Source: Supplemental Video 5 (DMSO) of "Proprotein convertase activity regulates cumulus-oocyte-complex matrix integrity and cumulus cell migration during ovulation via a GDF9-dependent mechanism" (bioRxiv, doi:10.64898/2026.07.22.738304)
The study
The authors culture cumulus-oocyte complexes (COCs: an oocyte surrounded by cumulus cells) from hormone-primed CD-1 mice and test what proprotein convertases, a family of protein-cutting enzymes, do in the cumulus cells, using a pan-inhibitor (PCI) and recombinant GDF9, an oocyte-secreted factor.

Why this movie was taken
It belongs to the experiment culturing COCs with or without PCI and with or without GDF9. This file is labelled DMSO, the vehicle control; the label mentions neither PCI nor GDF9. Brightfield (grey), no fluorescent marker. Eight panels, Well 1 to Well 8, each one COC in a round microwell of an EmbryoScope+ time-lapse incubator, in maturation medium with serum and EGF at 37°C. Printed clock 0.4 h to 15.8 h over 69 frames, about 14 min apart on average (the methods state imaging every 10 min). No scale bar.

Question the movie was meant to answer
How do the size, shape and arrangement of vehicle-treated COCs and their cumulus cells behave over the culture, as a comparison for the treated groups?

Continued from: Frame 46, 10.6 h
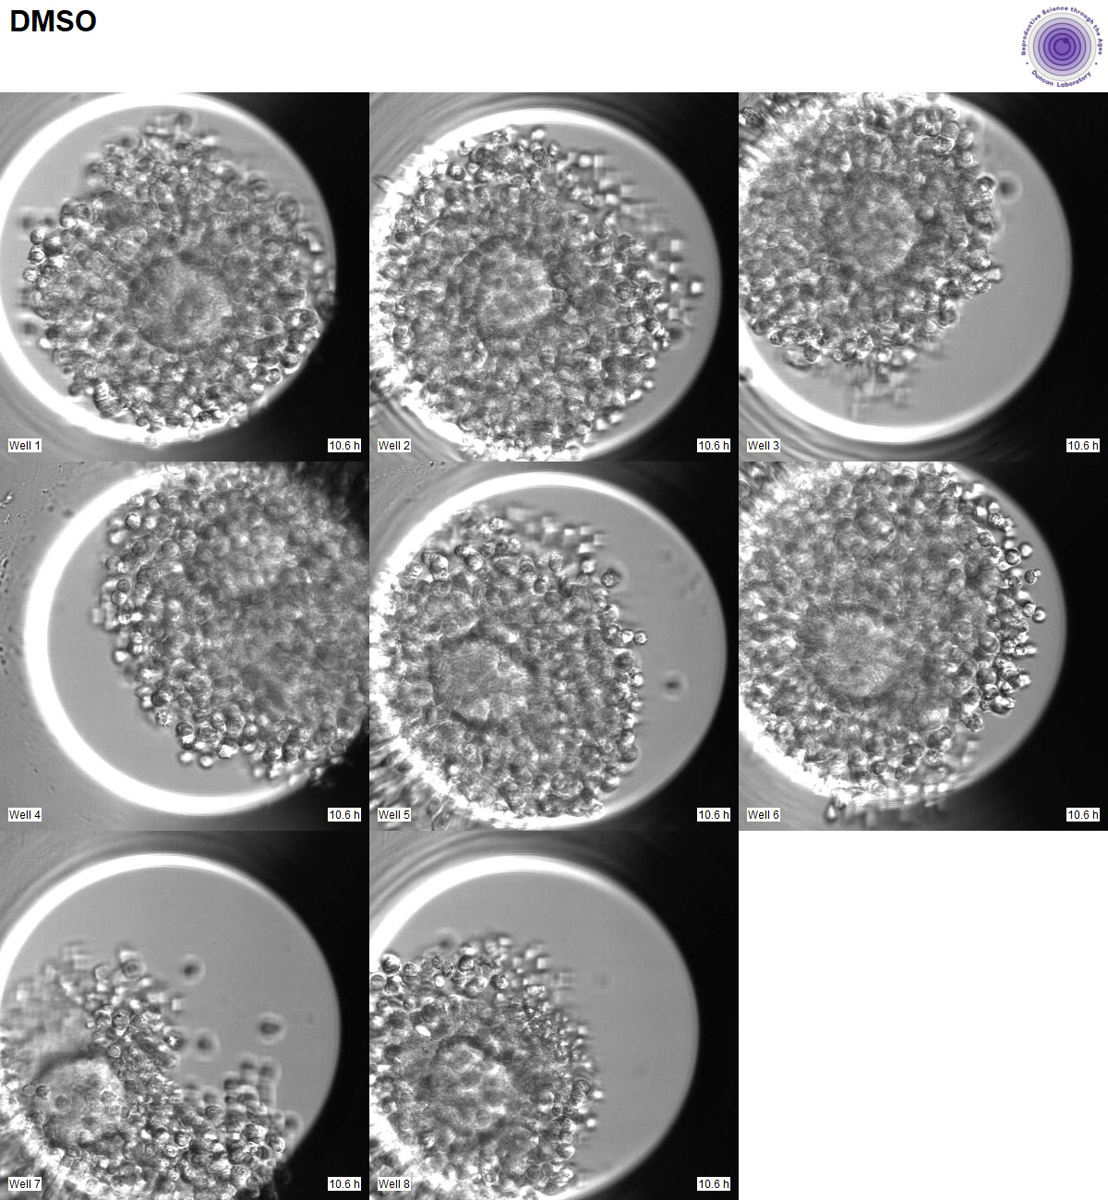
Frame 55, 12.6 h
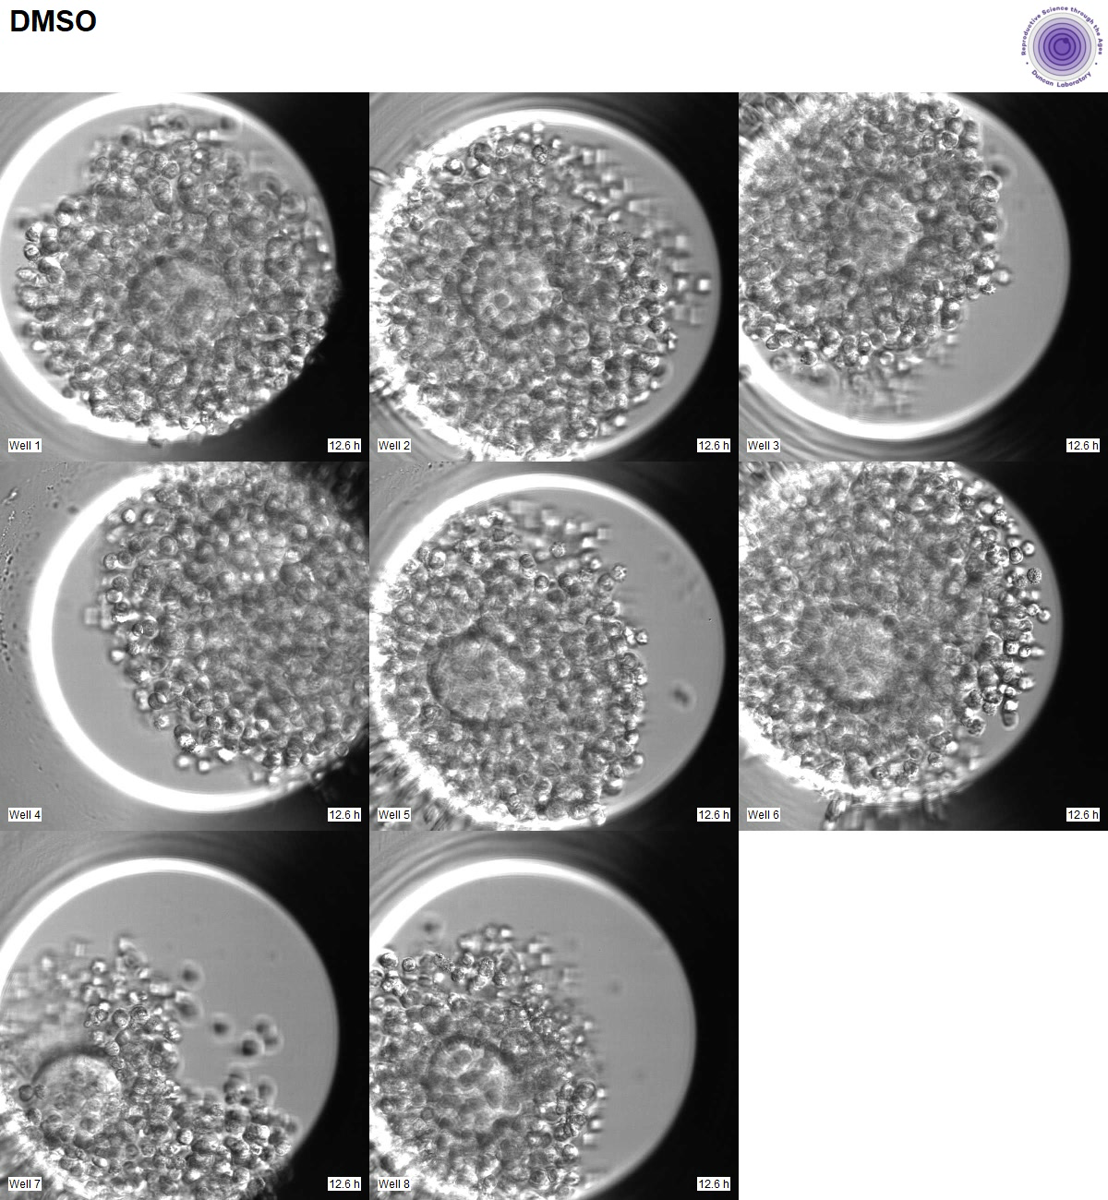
Cumulus expansion is slowing in extent while the cells keep separating inside the mass. Most complexes creep outward by only a few percent; Well 8 still gains somewhat more, but less than before. Well 4's deeper cells resolve further into distinct beads. Net gel build-up has probably slowed. In comparable EmbryoScope cultures, complexes from young mice expanded fastest at 5–8 h and then slowed (PMC10652338). The walls can restrain Wells 1, 2 and 6, but Wells 5 and 8 slow beside open space, so confinement is not the whole explanation. The rims stay cohesive, as a cross-linked matrix would keep them.

Beside Well 7, the loose round cells are detached but still mobile. At about 11.0 h a two-lobed body leaves the side cluster and comes to lie against a loose cell. At about 11.5 h that loose cell gives way to two smaller lobes, which could be division, fragmentation of a dying cell or two cells that had overlapped. Movement out of the cluster therefore explains part of the higher count, so not every loose body is a retracted spindle. No polar body is discernible.

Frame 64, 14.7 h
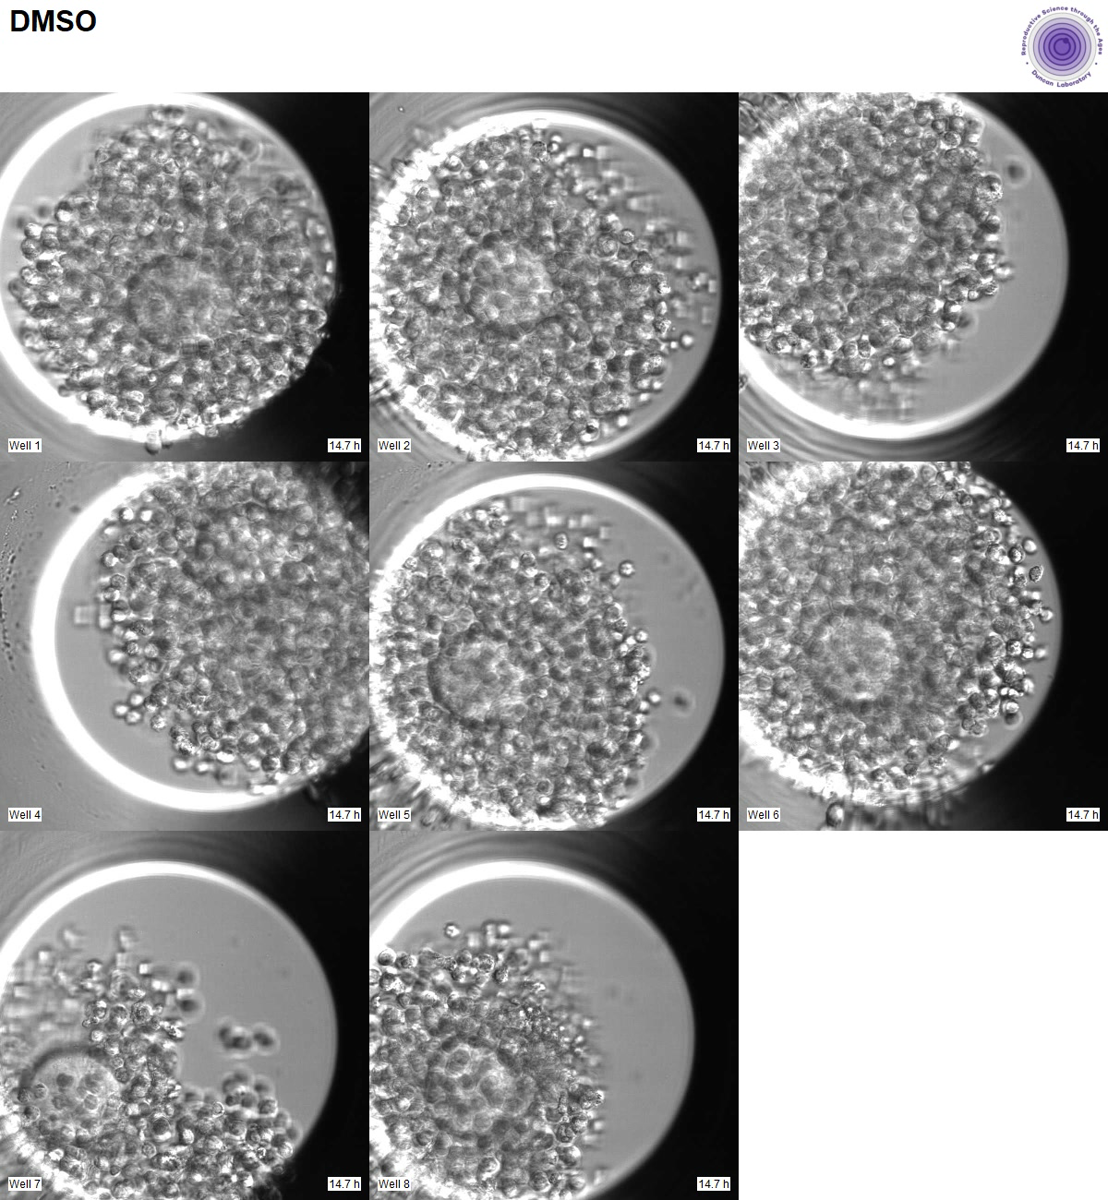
Cumulus expansion has essentially reached a plateau. The outer borders of Wells 1–6 hold nearly the same extent for two hours, including the free sides of Wells 3, 4 and 5. Hyaluronan build-up has probably stopped or is balanced by loss, while the gel stays cross-linked enough to retain most cells; no complex collapses or sheds its cumulus wholesale. In Wells 7 and 8, separate round cells stand out more clearly over the oocyte's face, so local loosening may continue, or focus has shifted.

The margin is the less stable part. The lone round body beside Well 3, present since the earlier outgrowth and almost reached by the advancing rim, lies clear of it again by about 13.5 h, so it is a leftover loose cell shifting position rather than newly shed. Single cells stand slightly apart from Well 5's edge, as weakly held cells would. Beside Well 7, the loose bodies shift repeatedly and gather into a short row without clearly increasing, so ongoing division or fragmentation gains no support. Drift with sticking, or residual motility, could regroup them. No polar body is discernible.

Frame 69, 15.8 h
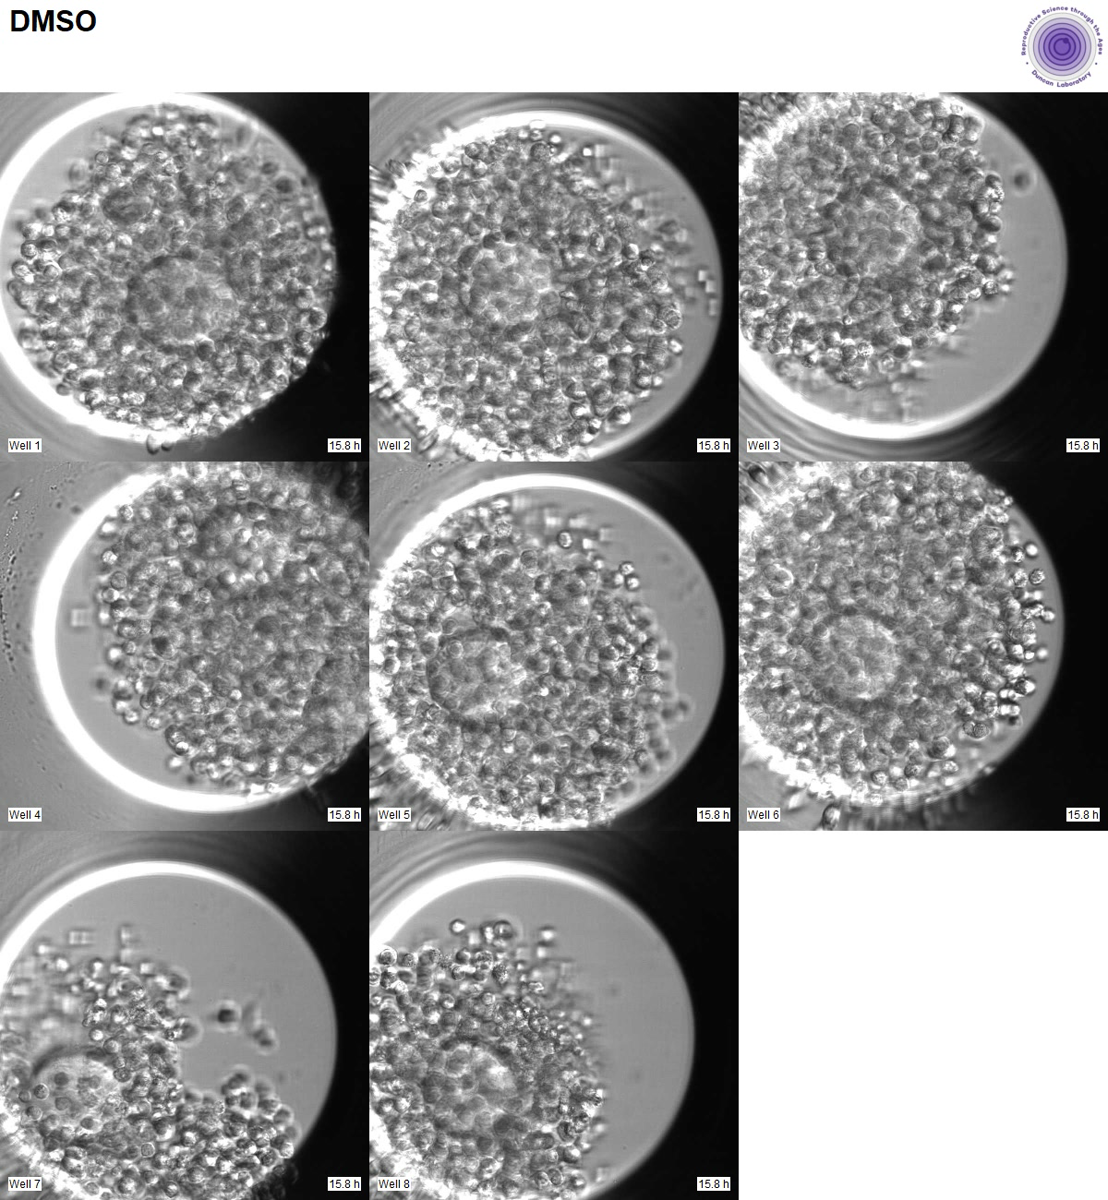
The cumulus complexes hold their expanded state through the end of the recording. The borders of Wells 1–4, 6 and 8 stay within a few percent, so matrix gain and loss still seem balanced, and most cells remain held together, as a cross-linked gel would keep them. Well 5 is a local exception: blurred, rounded cells come to lie just outside its free edge and close the gap to a loose body there. They could be weakly held cells settling or moving outward beneath the focal plane.

Beside Well 7, the row of loose bodies loosens, and at about 15.6 h its middle body becomes thin and pointed, still so at 15.8 h, while its neighbours stay rounded or two-lobed. One cell may be gripping the floor again, which would make the earlier retraction reversible, but deformation or fragmentation of a dying cell could look similar. No polar body is discernible, so the vehicle baseline here is sustained, cohesive expansion, with meiotic completion unresolved.

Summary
Cumulus cells wrap each oocyte. From other work, EGF and oocyte factors make them secrete hyaluronan, which serum-derived proteins help cross-link into a swelling, elastic gel. At 0.4 h most complexes are compact. By 2.4 h the rim cells round up with little gain in size, and by 4.4 h the masses begin to swell. From 6.5 to 10.6 h separation spreads inward, as gel accumulating between cells would produce, while each mass stays cohesive. Expansion slows by 12.6 h and plateaus by about 14.7 h, probably as matrix gain and loss balance, and it persists at 15.8 h.

A second behaviour runs alongside. Elongated cells or processes extend beyond Well 3 from about 2.8 h and Well 1 from about 3.1 h, then around others, and most retract or round up by about 7.6 h, leaving a few loose, still mobile cells. Nucleolus-like spheres in six oocytes (Wells 1, 2, 4, 5, 6 and 8) vanish by about 1.7 h, which fits germinal vesicle breakdown, but no polar body is discernible.

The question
The movie answers the baseline question clearly in kind but only partly in amount. Vehicle-treated complexes change from compact, sharp-edged masses (0.4 h) to enlarged, cohesive masses of separate round cells (8.5 and 12.6 h), then hold that state (15.8 h). Well 1, the most completely visible, ends roughly 1.5 to 1.7 times its starting width, by then against its wall; Well 2's visible area about doubles. Extent and timing vary: Well 8 starts late, at about 5–6 h, and Well 7 begins loose and irregular. Microwell walls and panel edges limit measurement in several wells. Without treated groups here, the movie cannot show what convertases or GDF9 do, and the hyaluronan itself is unseen.

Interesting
1. Outgrowth is transient around Wells 1, 3 and 7. Cumulus cells may pass through a brief adhesive, migratory phase before matrix coats them; in other mouse work such a phase peaks at ovulation and then declines (PMC10628455). Well 6's crawler rounds and re-extends within about half an hour, and one Well 7 cell turns pointed again at 15.6 h, so grip may be reversible. The retraction is fairly certain; its cause is not, and death could contribute at Well 7. Image actin, hyaluronan and a death dye at the well floor, and add hyaluronidase or a synthesis inhibitor.

2. Well 7's sheet, lying to one side of its oocyte, opens into rounded cells by 10.6 h. Oocyte factors may act at a distance, or EGF and serum may suffice once cells are primed. The loosening is clear, but the sheet started loose. Compare sheets cultured alone, with oocytes, or with GDF9.

3. The nucleolus-like spheres disappear (by about 1.7 h) before most cumulus swelling, so meiosis probably resumes before substantial expansion. Confidence is moderate: six oocytes agree, and the time matches the study's denuded oocytes (about 1 h), but focus or rotation could hide some spheres and the nuclear envelope is not resolved. Removal from the follicle alone can release arrest, so this need not reflect EGF. Track labelled chromatin and nuclear envelope alongside cumulus area.

